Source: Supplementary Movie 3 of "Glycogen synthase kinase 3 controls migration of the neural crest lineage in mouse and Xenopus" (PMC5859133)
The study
The authors culture cranial neural plates from embryonic day 8.5 mouse embryos on Matrigel, so that neural crest cells come out onto the dish, and test what GSK3 does in these cells using inhibitors and gene deletion.

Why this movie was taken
It is the control for a tamoxifen-inducible deletion of both GSK3 genes. The cells are Cre-negative (GSK3a fl/fl; GSK3b fl/fl; Rosa mTmG/+), so they keep both genes and carry membrane Tomato, a fluorescent protein that labels cell membranes. They were plated in the same dish as Cre-positive cells, which carry membrane GFP and are shown in a separate movie. Here there is a single greyscale panel, presumably the membrane Tomato channel; bright means more membrane label, at the cell surface or inside the cell. The identification rests on caption and file order; no label in the frames confirms it. Live imaging was on a Nikon A1R microscope. Frame interval, duration and scale are not given.

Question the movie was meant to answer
How do control neural crest cells move and change shape, and what kinds of protrusion, if any, do their edges make?

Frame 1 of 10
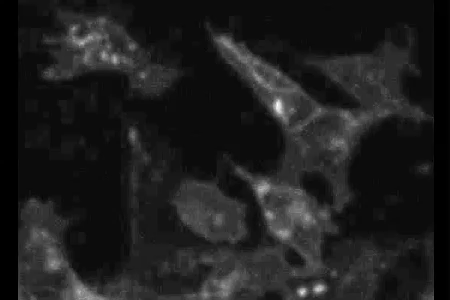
These are cranial neural crest cells that have left a mouse neural plate explant and are spreading on Matrigel. In the embryo such cells undergo an epithelial-to-mesenchymal transition and migrate into the face. In migrating crest generally, Rac-driven actin polymerisation pushes out flat lamellipodia, adhesions to matrix give traction, and myosin contraction pulls in the rear, while contact with neighbours can redirect protrusion. GSK3 can act on this machinery through many substrates, including β-catenin and regulators of microtubules and adhesion. Nearly all these cells are Cre-negative and should keep both GSK3 genes, so they set the normal behaviour. One is not: the very dim triangle with a straight edge, beside an oval cell, carries membrane GFP in the paper's merged movie, so it is a Cre-positive cell that probably still holds some Tomato.

The control cells are already mesenchymal: they lie loosely, with bare substrate between them, yet several still touch. One is drawn into a long taper and abuts a broad neighbour along a distinct membrane boundary; a second curved line runs along and across the taper, so it may be two closely packed cells. A cell below sends a narrow process into open space and has short, ragged projections on its opposite side. Faint, broad margins on other cells are probably thin lamellae. Membrane Tomato also marks bright clusters inside cells, probably endosomes and Golgi membranes, around dimmer areas that may be nuclei. A single frame cannot tell an advancing process from a retracting tail, so direction of travel remains open.

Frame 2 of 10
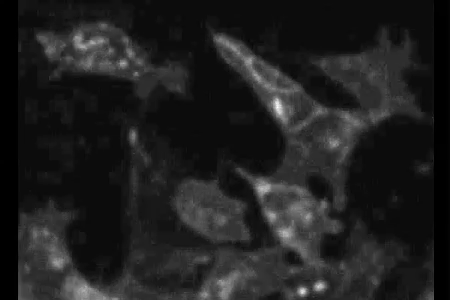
The crest cells are remodelling their edges faster than they move their bodies. The isolated cell shows this best, reshaping both ends while its centre stays almost in place. On one side it has enlarged one lobe and withdrawn the neighbouring one to a short spike; on the other, its faint rounded lamella has become two lobes with a notch between them, one reaching further outward. Local actin assembly probably drives the growing lobes, while weak adhesion or actomyosin tension lets the others collapse. With protrusions at opposite ends, the cell has not yet settled on one direction. Its smooth, concave side is probably under tension between adhesions, and its internal membranes have rearranged too.

Elsewhere, the cell at the lower left has spread a thin margin into open space. The lower central cell's narrow process looks slightly shorter, weakly favouring retraction, while its opposite edge now bears rounded projections. The tapered cell and its broad neighbour keep their contact.

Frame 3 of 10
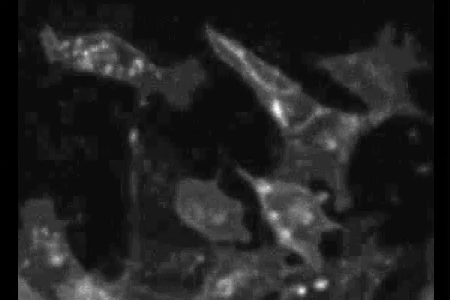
The isolated crest cell is starting to favour one end. Its outer lobe, facing the tapered cell, has widened into a faint fan reaching further across bare substrate, while the adjoining lobe has shrunk to a short spike with a brighter tip, probably a retraction remnant still held by adhesion. The fan lacks bright puncta, as expected of a thin lamella that excludes organelles. At the opposite end, the ragged lobe and lower spike have been reduced to one blunt projection, and the body has become slimmer. Competition between protrusions for Rac activity or membrane, with contraction behind, could explain this, but the body has barely advanced, so persistent migration is not established. Internal membranes have broken from a ribbon-like cluster into separate puncta, some nearer the fan.

The lower central cell has exchanged rounded projections for a pointed spike and a small knob, and the lower-left cell's margin has narrowed to a blunt lobe. The tapered cell's tip reaches slightly further out, without losing its neighbour.

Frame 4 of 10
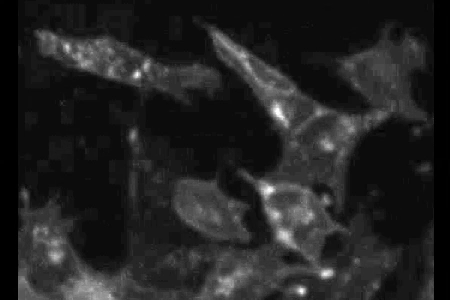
The isolated crest cell is stretching along one axis rather than crawling as a unit. Its leading lamella reaches further toward the tapered cell, but it has narrowed from a broad fan into a tongue with a ragged lower edge, so protrusion is probably now confined to a few sites. The spike beside it is gone, supporting its reading as a retraction remnant. The opposite end has also crept outward and now holds puncta, so the bias toward one end is weaker than I suggested. The concave underside has straightened, as expected if the spike's adhesion let go and tension evened out. Internal membranes are spread as finer puncta through the body.

The tapered cell extends a faint, thin process from its tip, still touching its neighbour. The upper-right cell has pulled back its pointed side and reshaped its fingers, while the lower-left cell's blunt lobe has become several short spikes. The lower central cell's pointed spike is longer and thinner, but its body has stayed in place.

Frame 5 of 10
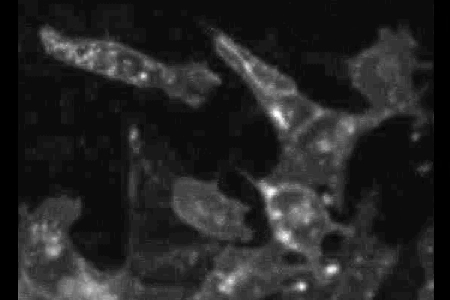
The crest cells keep switching between spiky and sheet-like edges, which suggests that local protrusion is repeatedly started and abandoned. The lower-left cell shows this best: its cluster of short spikes has given way to a broad, smooth, puncta-free lobe over open substrate, probably a lamella filled out by branched actin assembly.

The isolated cell's leading end has widened again into two lobes, one pointed toward the tapered cell and one rounded below, so the narrowing I noted was temporary. Its opposite end has tapered and drawn in slightly, restoring some of the bias toward the leading end. With little movement of the body, this is still weak evidence of polarised crawling.

The upper-right cell has rounded off its formerly pointed side while keeping a lobed edge opposite. The lower central cell has a rounder outline and its side spike is blunter, though its fine process persists, perhaps still anchored. The tapered cell's tip has thinned to a faint thread, probably beginning to retract, while its contact with its neighbour holds.

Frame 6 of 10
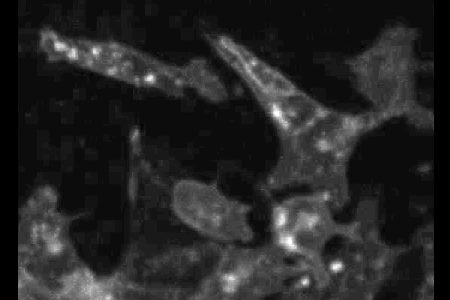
The lower central crest cell is peeling away from the broad cell above it. Its upper edge has drawn back, opening a gap across most of what had looked like a shared border, while contact persists near a bright spot at one corner. Its fine process has largely withdrawn, leaving faint traces, which strengthens the retraction reading. Actomyosin contraction overcoming adhesion probably drives this. Migrating crest often retracts after contact, but one partial separation cannot show that contact triggered it. The bright internal membranes near the withdrawn corner have also regrouped.

The isolated cell has replaced its forked leading end with one rounded, puncta-poor lobe behind a slight neck, while its opposite end has broadened and gained bright puncta, so its polarity remains unsettled. The lower-left cell's smooth lamella has become a narrower lobe containing puncta, with a fine, filopodium-like spike nearby. The tapered cell's thread persists, so its suspected retraction is not confirmed.

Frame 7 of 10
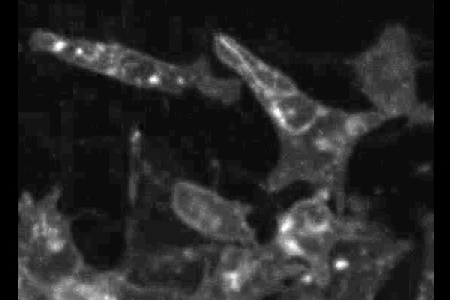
The lower central crest cell continues to separate from the broad cell above. The gap between them has deepened into an arc, and the lower cell's upper edge has rounded as the corner facing the gap drew in. Contact now seems limited to a small, bright knob at the other corner, as expected if contraction is pulling against a last adhesion. On the side away from the gap, a faint sheet has spread where there was a narrow process and bare substrate. If it belongs to this cell, protrusion has shifted away from the failing contact, which would fit contact inhibition of locomotion, but the overlap with neighbours leaves ownership uncertain.

The tapered cell has lost its thread and has a blunt tip, so retraction is now supported. Its boundary with its neighbour holds, bowing smoothly into the broad cell. The isolated cell lengthens at both ends, its lamella nearing the tapered cell, so it is still stretching more than crawling. The lower-left cell has switched from a lobe back to spikes.

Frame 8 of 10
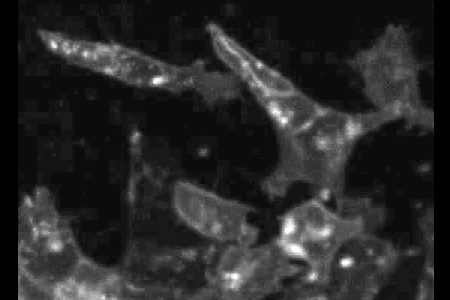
The lower central crest cell has let go of most of its last upper contact. Its bright knob now sits apart from the cell's edge, beside the broad cell, as if contraction had pulled the cell off and left an adhesive, membrane-rich remnant; a fine link below detection is possible. The edge beneath is peaked with a concave flank, suggesting tension, and the cell's internal membranes have shifted away from the gap while the knob stayed put. A blunt lobe now projects from the side away from the gap, modestly strengthening the contact-inhibition reading. The faint, pointed sheet seen there earlier has shortened beside a rounder, dim neighbour, so part of it probably belonged to that neighbour.

The isolated cell's ragged, puncta-poor lamella now reaches or nearly reaches the tapered cell's flank at its upper corner, though its foremost edge has hardly advanced; the opposite end has narrowed to a point and drawn inward. Withdrawal behind with an almost stationary front shortens the cell slightly and gives polarised crawling only weak support. The tapered cell's tip has extended and sharpened again, so its retraction was temporary. The lower-left cell's paired spikes have merged into a broader, fringed lobe.

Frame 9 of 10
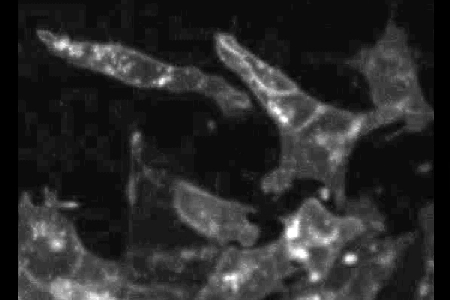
The isolated crest cell's front is sliding along its neighbour rather than backing away: the ragged lamella has become a narrower, smoother lobe bent along the tapered cell's flank, with its tip further forward than before. The upper corner that had touched the flank has pulled back, opening a thin dark gap. In Xenopus crest, N-cadherin at contacts suppresses Rac1 and protrusion locally and promotes them at the free edge (PMC2913244); a similar response could explain the lost corner and the redirected lobe, but these cells also remodel free edges just as readily. The opposite end stays in place with a blunt tip, so the cell has lengthened again rather than crawled.

The tapered cell has drawn its tip back again while keeping its boundary with the broad cell. The broad cell's flared foot has condensed into a rounded knob, probably a lamella losing adhesion and contracting. Below it, the lower central cell stays separated, its peaked edge lying clear of the bright remnant.

The lower-left cell has replaced its fringed lobe with separate spikes. A short rod beside them outshines the cell's own margin, so it may not be one of its protrusions. The upper-right cell has sharpened its top into a faint point.

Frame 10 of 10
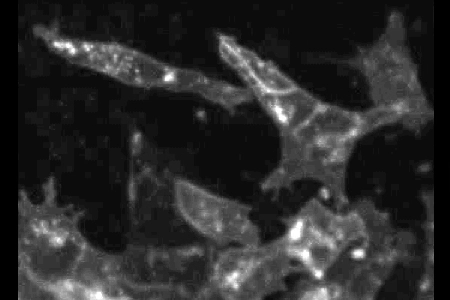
The lower central crest cell and its dim neighbour are protruding on the side away from the earlier gap. The central cell's blunt lobe has broadened into a rounded flap that curves around a bright round body lying over or within the neighbour, and beside it the neighbour's faint margin has spread into a wide, ragged, low-signal sheet, probably an actin-driven lamella. This fits repolarisation after separation. However, the broad cell's descending process now meets or nearly meets the new flap, so the pair have not clearly dispersed. The bright remnant stays put, as expected of material stuck to substrate or neighbour.

The isolated cell's front has narrowed to a point that meets the tapered cell's flank, closing most of the dark gap. This weakens the contact-inhibition reading: the loss of contact was brief and the cell did not turn away. The broad cell's knob has flattened back into a fringed foot, so its contraction was also reversible. The lower-left cell keeps several upright spikes, and the upper-right cell's point has lengthened into a tall spike. Across these frames, control cells alternate lamellae and spikes while their bodies move less than a cell length; the isolated cell's front advances by more than half its starting length, mostly by stretching.

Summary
Neural crest cells move by extending thin actin-driven lamellae, gripping matrix and contracting elsewhere. That machinery is known from other work; here membrane Tomato shows only its result. Times are frame numbers, because the interval is unknown.

The isolated cell changed from a ragged, multi-lobed shape (frame 1) to a long spindle, about 1.7 times its starting length by frame 9. Its front lamella forked, merged and reached a neighbour's flank by frame 8. It slid along that flank in frame 9, losing touch at one corner, and met it again in frame 10. Its rear stayed near its starting place while its centre shifted by about a third of the starting length, so stretching exceeded crawling. The lower central cell lost its upper process and peeled from the broad cell (frames 6–8), then it and a dim neighbour spread on the far side (frame 10). The lower-left cell alternated spikes and lobes. The upper-right cell withdrew a pointed side (frames 1–5) and later raised a spike (frames 9–10). The tapered cell's tip repeatedly extended and withdrew, but its base stayed joined to the broad cell. Contacts therefore differed: some held, one mostly failed, one formed.

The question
Partly answered. Control cells make broad, puncta-poor lamellae, presumably lamellipodial (isolated cell, frames 3, 6 and 8), and short or fine spikes, some probably filopodial (lower-left cell, frames 6, 7 and 10). Both are short-lived, and one edge can switch between them. Cells elongate, round up and partly separate, but their bodies stay within a cell length of where they began. Without an actin marker, filopodia cannot be separated from retraction fibres. Without scale or interval, speed and persistence are unknown. The movie shows too few cells to define normal behaviour. One Cre-positive cell, identified by GFP in the merged movie, lies faintly in this field and hardly changes its outline over ten frames. One cell cannot show what losing GSK3 does, and an oval control cell beside it is also quiet.

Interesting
The bright knob between the lower central and broad cells was already in place by frame 3, before separation, and stayed almost fixed through frame 10 while the lower cell's internal membranes moved away. It may be a lasting adhesion left as a membrane remnant, or a migrasome-like swelling, which forms at tips or junctions of retraction fibres in other cells (PMC11473597). Confidence is moderate, since it could belong to the broad cell. Mosaic labelling with paxillin, N-cadherin or tetraspanin-4 imaging would test this.

The "tapered cell" contains a curved membrane line along and across its middle in every frame; it sharpens later together with the known junction below it, so that change is probably optical. It may really be two cells in a chain with stable junctions. Confidence is moderate, because overlap or a nuclear border could look similar. A nuclear label and z-stacks would decide.

A bright internal compartment in the isolated cell shifted frontward from frame 3 to frame 10, but it stayed about 60% of the way from rear to front throughout. That favours passive carriage in a stretching cell over active transport of Golgi or recycling membrane to the front. Confidence is moderate. Live Golgi and Rab11 markers, with trafficking blocked, would distinguish these.

